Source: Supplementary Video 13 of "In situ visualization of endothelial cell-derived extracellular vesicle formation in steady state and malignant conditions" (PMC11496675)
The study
The authors use intravital two-photon microscopy of the skull (calvarium) bone marrow in living, anaesthetised mice to ask whether and how endothelial cells, which line blood vessels, release large extracellular vesicles, in healthy mice and in mice with blood cancer.

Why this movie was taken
It belongs to the leukaemia part. A Flk1-GFP reporter mouse was imaged 18 days after intravenous transplantation of MLL-AF9 acute myeloid leukaemia (AML) cells. Green is Flk1-GFP, marking endothelial cells; red is membrane tdTomato in the AML cells; grey is listed as bone (collagen second-harmonic signal). Single panel: the first frame shows red and green, the last only green; when or why red disappears is not stated. The last frame is stamped 127.6 min; the first has no visible clock. The paper gives 2–3 min intervals for its steady-state time-lapses, but no interval for this file. Methods state 5 µm z-steps; whether this movie is a projection is not stated. Scale bar 50 µm.

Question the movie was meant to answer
How do Flk1-GFP+ endothelial cells in AML-burdened marrow behave over time, and does any GFP+ material separate from them?

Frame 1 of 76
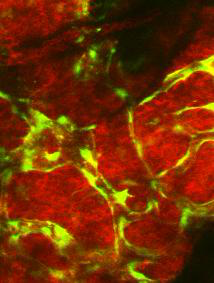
This is calvarial bone marrow, where blood runs through wide, thin-walled sinusoids. Their endothelial cells normally lie flat in a continuous lining that regulates traffic of cells and plasma between marrow and blood, and supports blood-forming stem cells. Flk1 (VEGFR2), the receptor through which VEGF promotes endothelial survival and growth, drives the GFP here, so GFP outlines endothelial cells. Membrane tdTomato marks the AML cells. The experiment asks whether this endothelium changes shape or sheds large pieces over about two hours.

By day 18 leukaemia dominates the tissue: AML cells pack the spaces between vessels so densely that individual cells cannot be resolved, while the large unlabelled areas are probably bone or outside the marrow. The endothelium forms thin, branching strands, some paired like the two walls of a vessel, with thick GFP-rich swellings that are probably cell bodies around nuclei. Several strands look broken, and a few compact GFP+ bodies seem isolated, including one beside a curved vessel wall. In other work AML remodels and damages marrow vessels, which would fit, but a wall leaving the optical plane would look the same. Whether these bodies are attached cells, rounded-up cells or released material needs time to show.

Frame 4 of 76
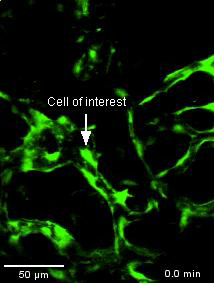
This is the same moment as the opening view, now stamped 0.0 min and shown without tdTomato, so it is the baseline and says nothing yet about whether the endothelium is stable. The AML cells have not left: their signal is simply no longer displayed, and the dark spaces between vessels are largely the ones they pack in the opening view.

The authors single out one endothelial cell beside a pair of vessel-wall strands. Its body is plump, roughly 20 µm long, with a blunt end and a tapered end that seems to run into a thin strand leading to a star-shaped neighbour. That suggests it is still anchored on one side, although overlap in depth could mimic contact. A flat sinusoidal cell is thickest around its nucleus, so this bulk may be normal. It could also be a cell that has begun to pull in its edges, and one time point cannot separate these. No GFP+ material is seen detaching yet.

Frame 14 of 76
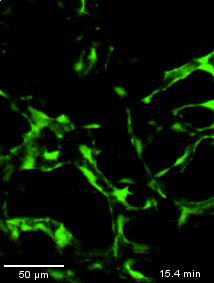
The endothelium holds its architecture over these 15 minutes, and no GFP+ material is seen separating. The marked cell stays in place. Its tapered end now continues more clearly as a thin strand to the star-shaped neighbour, facing a second strand across a narrow dark gap. This strengthens the view that it is a lining cell still anchored in one wall of a small vessel, its thick part probably housing the nucleus.

The cell body looks slightly slimmer, which could be early reshaping. However, endothelium elsewhere changes modestly too: a faint meshwork near the lowest vessels fades, while a slender body above the marked cell looks longer. Such scattered changes fit a small shift in tissue depth better than coordinated remodelling, so the slimming is not yet convincing retraction.

The persistence of most isolated GFP+ bodies argues against their being freely carried in blood, which would sweep them away within seconds. They are probably attached cells or vessel walls cut by the imaging plane, though trapped fragments remain possible.

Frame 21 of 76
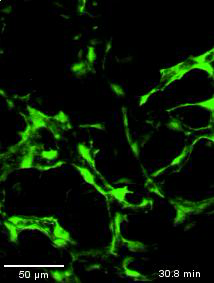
The endothelium stays connected through the first half hour, and no GFP+ material clearly leaves it. The marked cell keeps its bulk and its strand to the star-shaped neighbour, so the earlier slimming has not progressed into retraction. Its small side projection, joined to the body at 15 and 22 minutes, is now set off by a narrow dark gap. It stays beside the cell, so a thin bridge outside the imaged depth is more likely than release.

In the opposite wall, the facing cell shows a more distinct bulge that narrows into a strand, perhaps modest reshaping around its nucleus. The arched vessel nearest the scale bar now resolves into fine strands around dark gaps, with its end swelling partly divided. That could be wall thinning or gaps opening, but fine detail sharpens elsewhere too and the faint meshwork near the lowest vessels returns, so changing depth probably explains much of it.

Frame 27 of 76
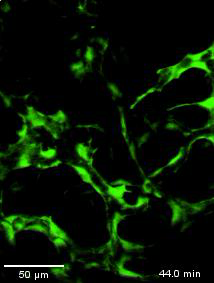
The endothelium stays joined up, but individual cells are reshaping slowly, and no GFP+ material separates. The marked cell now looks more compact: its long taper has given way to a blunter body that narrows abruptly into a fine strand, still reaching toward the star-shaped neighbour. This could be cytoplasm being drawn back toward the nucleus, an early retraction, although a depth shift could also hide part of the taper. Its side projection is joined to the body again, which supports the earlier view that the gap was not release.

The clearest directional change is in a separate, larger vessel across the marrow space from the marked cell. Its free-ending process turns from a blunt knob into a slender point aimed at a neighbouring thin endothelial strand, and the gap between them narrows by roughly 5 µm, from about 12 to 7–8 µm. Actin-driven extension is a likely cause. In earlier work on this leukaemia model, marrow endothelium formed and withdrew such sprouts [PMC5766835], but whether this one will join its neighbour is unknown.

The arched vessel's internal strands change back and forth, so they give no good evidence of wall breakdown.

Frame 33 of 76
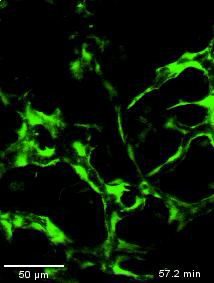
The endothelium remains a connected network, and the marked cell continues to gather into a more compact body. Its lower taper has thinned, and the fine strand to the star-shaped neighbour still runs alongside, but the link from body to strand is now narrow and faint. The change is gradual until the final view, which is sharper overall, so part of the apparent narrowing is image quality. Cytoskeletal contraction drawing cytoplasm toward the nucleus is a plausible cause. No GFP+ piece separates; the side projection stays beside the cell.

Elsewhere, more connections become visible. The facing wall now continues as a clear strand to the vessel below, a gap beside the small ring-like junction is bridged to a triangular cell, and an apparently isolated body near the large vessel gains a strand toward the wall. Cells could be extending to one another, but a slow depth shift would reveal existing links too. Either way, these links favour attached endothelium over released material for at least that body.

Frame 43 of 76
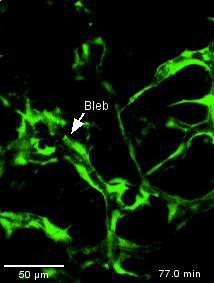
The marked endothelial cell reverses its compaction and pushes out its free end, where the authors now label a bleb. Its short, blunt body lengthens by roughly 10 µm toward the neighbouring large vessel, mostly between 64 and 73 minutes, and its other end again merges broadly with the strand to the star-shaped cell. The earlier compaction was therefore not sustained retraction; it was reversible reshaping or a depth shift.

The bleb is newer: a rounded tip a few micrometres across that is distinct only at 77 minutes, brighter than the slightly waisted cytoplasm behind it. In other cells, blebs form when contractile pressure pushes membrane off the actin cortex, usually within a minute. An actin-driven protrusion could look similar. The tip is still joined to the cell, so no release has occurred; a narrowing neck would be the next evidence for it.

Across the marrow space, the process seen advancing earlier appears to reach its target. From about 68 minutes a fine thread, probably a filopodium, runs on from its tip, and by 77 minutes it meets the neighbouring thin strand. This looks like an endothelial sprout touching another wall, although one could pass over the other in depth, and no lumen is shown.

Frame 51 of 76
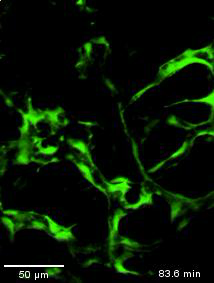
The marked endothelial cell appears to release a piece of itself, the first convincing separation in this movie. At 79 minutes the bleb has become a small GFP+ body at the cell's tip, with little or no visible neck, and the authors now call it an extracellular vesicle (EV). By 81 minutes a dark gap divides them, and it persists at 84 minutes. The gap opens mainly because the body, roughly 3–4 µm across, shifts a few micrometres toward the large vessel while the cell's end stays nearly still. Cortical contraction could have pinched the neck, but a thin tether below detection or outside the imaged depth remains possible.

The body carries GFP, so it probably enclosed endothelial cytoplasm. It creeps rather than vanishing, so it is not in free blood flow; AML cells or matrix may confine it. The parent cell keeps its shape and its strand to the star-shaped neighbour, which favours local shedding over apoptotic break-up.

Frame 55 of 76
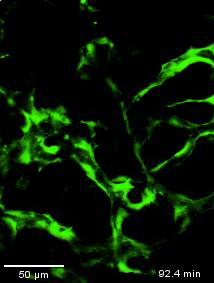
The released body stays apart from its parent until 90 minutes, which makes a brief flicker of the neck less likely and strengthens the reading of shedding. The dark gap persists to 90 minutes; at 92 only faint signal lies in it, which could be the parent's edge spreading back or an unresolved tether. The body keeps roughly its size and its place between the marked cell and the large vessel, because the whole field drifts together. It is therefore probably trapped against cells or matrix, or still held by a fine link. It neither disperses nor is visibly taken up, so its membrane probably still holds its GFP.

The marked cell does not break up or bleb again. Its strand to the star-shaped neighbour becomes fainter, while the facing wall's strand stays distinct. Thinning is possible, but other links fade or appear in the same interval, so changing depth is likely.

At the end of the arched vessel, an endothelial cell's thin free spike shortens by roughly 5 µm, mostly between 86 and 88 minutes. This suggests retraction, although it too could be leaving the imaged depth. No piece is left behind there.

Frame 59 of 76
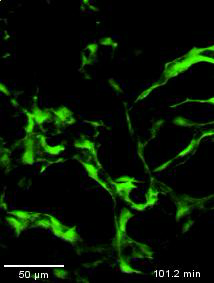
The released body remains visible until 99 minutes, roughly 18 minutes after the gap opened, but its isolation is less clean than before. At 95–97 minutes faint GFP spans the space to the parent, at a little under half the body's brightness, as the distance between them narrows to about 5 µm. The parent's edge may be spreading back, or a thin tether may have come into view. At 99 minutes the body has moved about 3 µm closer to the crescent-shaped endothelial cell of the large vessel, and at 101 it is no longer distinct. It did not shrink or fragment first. Contact with that neighbour makes uptake or fusion possible, but movement out of the imaged depth is as likely, because several fine processes nearby dim together.

The parent cell keeps its body and its tapering connection along the vessel wall without a second bleb, which continues to argue against apoptotic break-up. In the facing wall, the cell's upper process fades progressively into a faint wisp while its body and lower strand persist. That could be slow retraction, or the same depth shift.

The star-shaped neighbour's fine spike reaches roughly 10 µm from its body. It may be extending, or simply coming into view.

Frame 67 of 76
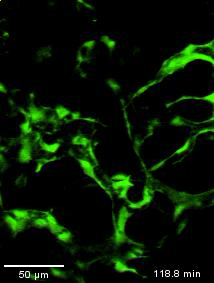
The released body does not reappear, so its fate stays unresolved, and no second piece is seen leaving an endothelial cell. The parent cell persists, but by 117–119 minutes its body shows a dark centre and its strand toward the star-shaped neighbour ends short. Reshaping around an internal space is possible, as is retraction of the strand, but the neighbour's fine spike also fades, so a depth shift could explain both.

In the arched vessel, the end swelling loses a small projection, then a dark spot appears near 108 minutes and widens until the tip is nearly divided by 119. This directional opening could be local thinning, a vacuole or cells parting. It divided partly earlier and recovered, so it is not evidence of release.

In the large vessel, a fine process becomes continuous with its cell body, probably by extension or by a link coming into view. A dim body appearing at 110 minutes far from the marked cell has no visible parent, so entry into the imaged depth is likelier than shedding.

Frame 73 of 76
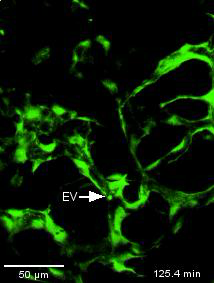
A second small GFP+ body appears, this time beside a thin wall strand. The authors mark the strand at 119 minutes, where an elongated endothelial cell tapers into a thread that is already very thin and continues past the star-shaped neighbour toward the vessel below. At 121 minutes a dim body about 3–4 µm across appears beside the thread, in a spot that was dark before, and stays there at 123 while the thread fades further. By 125 minutes that spot is empty. A compact body of similar size but about twice as bright sits roughly 6 µm away, at the end of the taper, and the thread is interrupted just beyond it. The authors call this body an EV.

Unlike the first release, no bleb is seen growing from a parent. One body may have moved along the wall, or a failing thread may have snapped and recoiled into a bead; two separate bodies, or one rising into focus, are also possible. The bright body almost touches both the taper and the star-shaped cell, so its parent and full detachment remain unproven. The elongated cell keeps its shape, which argues against apoptotic break-up. In the same leukaemia model, endothelial fragments of 1–4 µm have been found inside marrow vessels [PMC5766835], so the size is plausible.

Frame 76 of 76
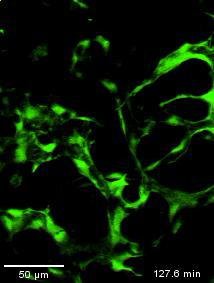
The second small body is no longer visible at the end of the elongated cell's taper, about two minutes after it was brightest, and no fragments mark where it went. It could have been carried off by flow, taken up by a neighbour or moved out of the imaged depth; with AML cells not displayed, uptake by them cannot be judged. The taper now ends in a fine point, and the thread beyond it remains largely interrupted for several micrometres before the strand of the vessel below resumes. That fits a thread that has thinned away or broken, although it could still run out of focus, and it does not show that the body came from it.

Across the marrow space, the sprout's fine thread now crosses the neighbouring strand and continues a few micrometres beyond it. Its tip is therefore passing over or along that wall rather than ending in a simple junction.

The elongated cell, its star-shaped neighbour and the wider network persist, and the arched vessel's tip remains joined. Over 128 minutes, then, mostly stable endothelium yields one well-supported release and one weaker candidate, without visible cell break-up. Whether leukaemia promotes this shedding needs comparison with healthy marrow.

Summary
Sinusoidal endothelial cells form a thin, branching lining through marrow that AML cells fill densely in the opening view. Over 127.6 minutes this network keeps its overall layout while individual cells slowly reshape. The marked cell appears more compact by about 50 minutes, then lengthens by roughly 10 µm, mostly between 64 and 73 minutes, and carries a small bleb at its free end by 77 minutes. At 79 minutes the bleb has become a GFP+ body with little or no neck, and a dark gap separates it from the cell by 81 minutes. The body, 3–4 µm across, stays nearby until 99 minutes, with faint signal partly refilling the gap from about 92 to 97 minutes, and is not distinct at 101. The parent cell persists without breaking up, which favours local shedding over apoptosis. Contractile pressure followed by neck pinching is a plausible mechanism, but the movie shows neither force nor membrane scission. A second body appears dimly beside a thinning endothelial thread at 121–123 minutes. At 125 a brighter one sits about 6 µm away at the end of an elongated cell's taper, and it is gone at 127.6. Elsewhere, a sprout-like process extends and appears to touch a neighbouring strand by 77 minutes.

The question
The movie answers this partly. Flk1-GFP+ endothelium in AML-burdened marrow is mostly stable, with slow reshaping of cell bodies and processes. GFP+ material probably does separate once: the bleb at frame 43 (77.0 minutes), the gap in the frames up to 51 (81–84 minutes), and continued separation to 90 minutes form a coherent sequence. The faint bridge seen at 92–97 minutes means that a fine tether, or a link outside the imaged depth, cannot be excluded. The candidate near frame 73 is weaker, because no bleb preceded it, its parent is uncertain, it is not clear that the dim and bright bodies are the same, and it vanished by frame 76. The fate of both bodies is unknown. This movie alone cannot show that leukaemia causes shedding: another time-lapse from the same study, not listed as leukaemic, shows a similar bleb followed by a small body, so the useful comparison is how often this happens.

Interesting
First, the marked cell compacts and re-extends before blebbing. Contraction could load the cortex and prime the bleb. Confidence is low, because depth shifts could mimic both changes. Faster, finely spaced volumes with an actin or myosin reporter, then myosin inhibition, would test it.

Second, the released body lingers within about 10 µm of its parent for about 18 minutes, and is last seen moving about 3 µm closer to a crescent-shaped endothelial cell. It may lie on the marrow side of the wall, trapped among AML cells, or be tethered inside the vessel, where endothelial fragments of 1–4 µm have been found in this leukaemia model [PMC5766835]. I am fairly sure it is not in free flow, but unsure which side it occupies. A dye in the plasma, with AML cells displayed throughout, would distinguish these and reveal uptake.

Third, one endothelial process closes a gap of roughly 12 µm between 31 and 77 minutes, first as a slender point and then as a fine thread that later crosses the neighbouring strand, while a spike on the arched vessel shortens by about 5 µm. In the same model, leukaemic marrow vessels form and withdraw sprouts without making lasting branches [PMC5766835], so this contact may not become a vessel. Confidence is moderate that it is true extension, low that the two walls join. Junction labelling, dye in the plasma and VEGFR2 blockade, in leukaemic and healthy mice, would help decide.

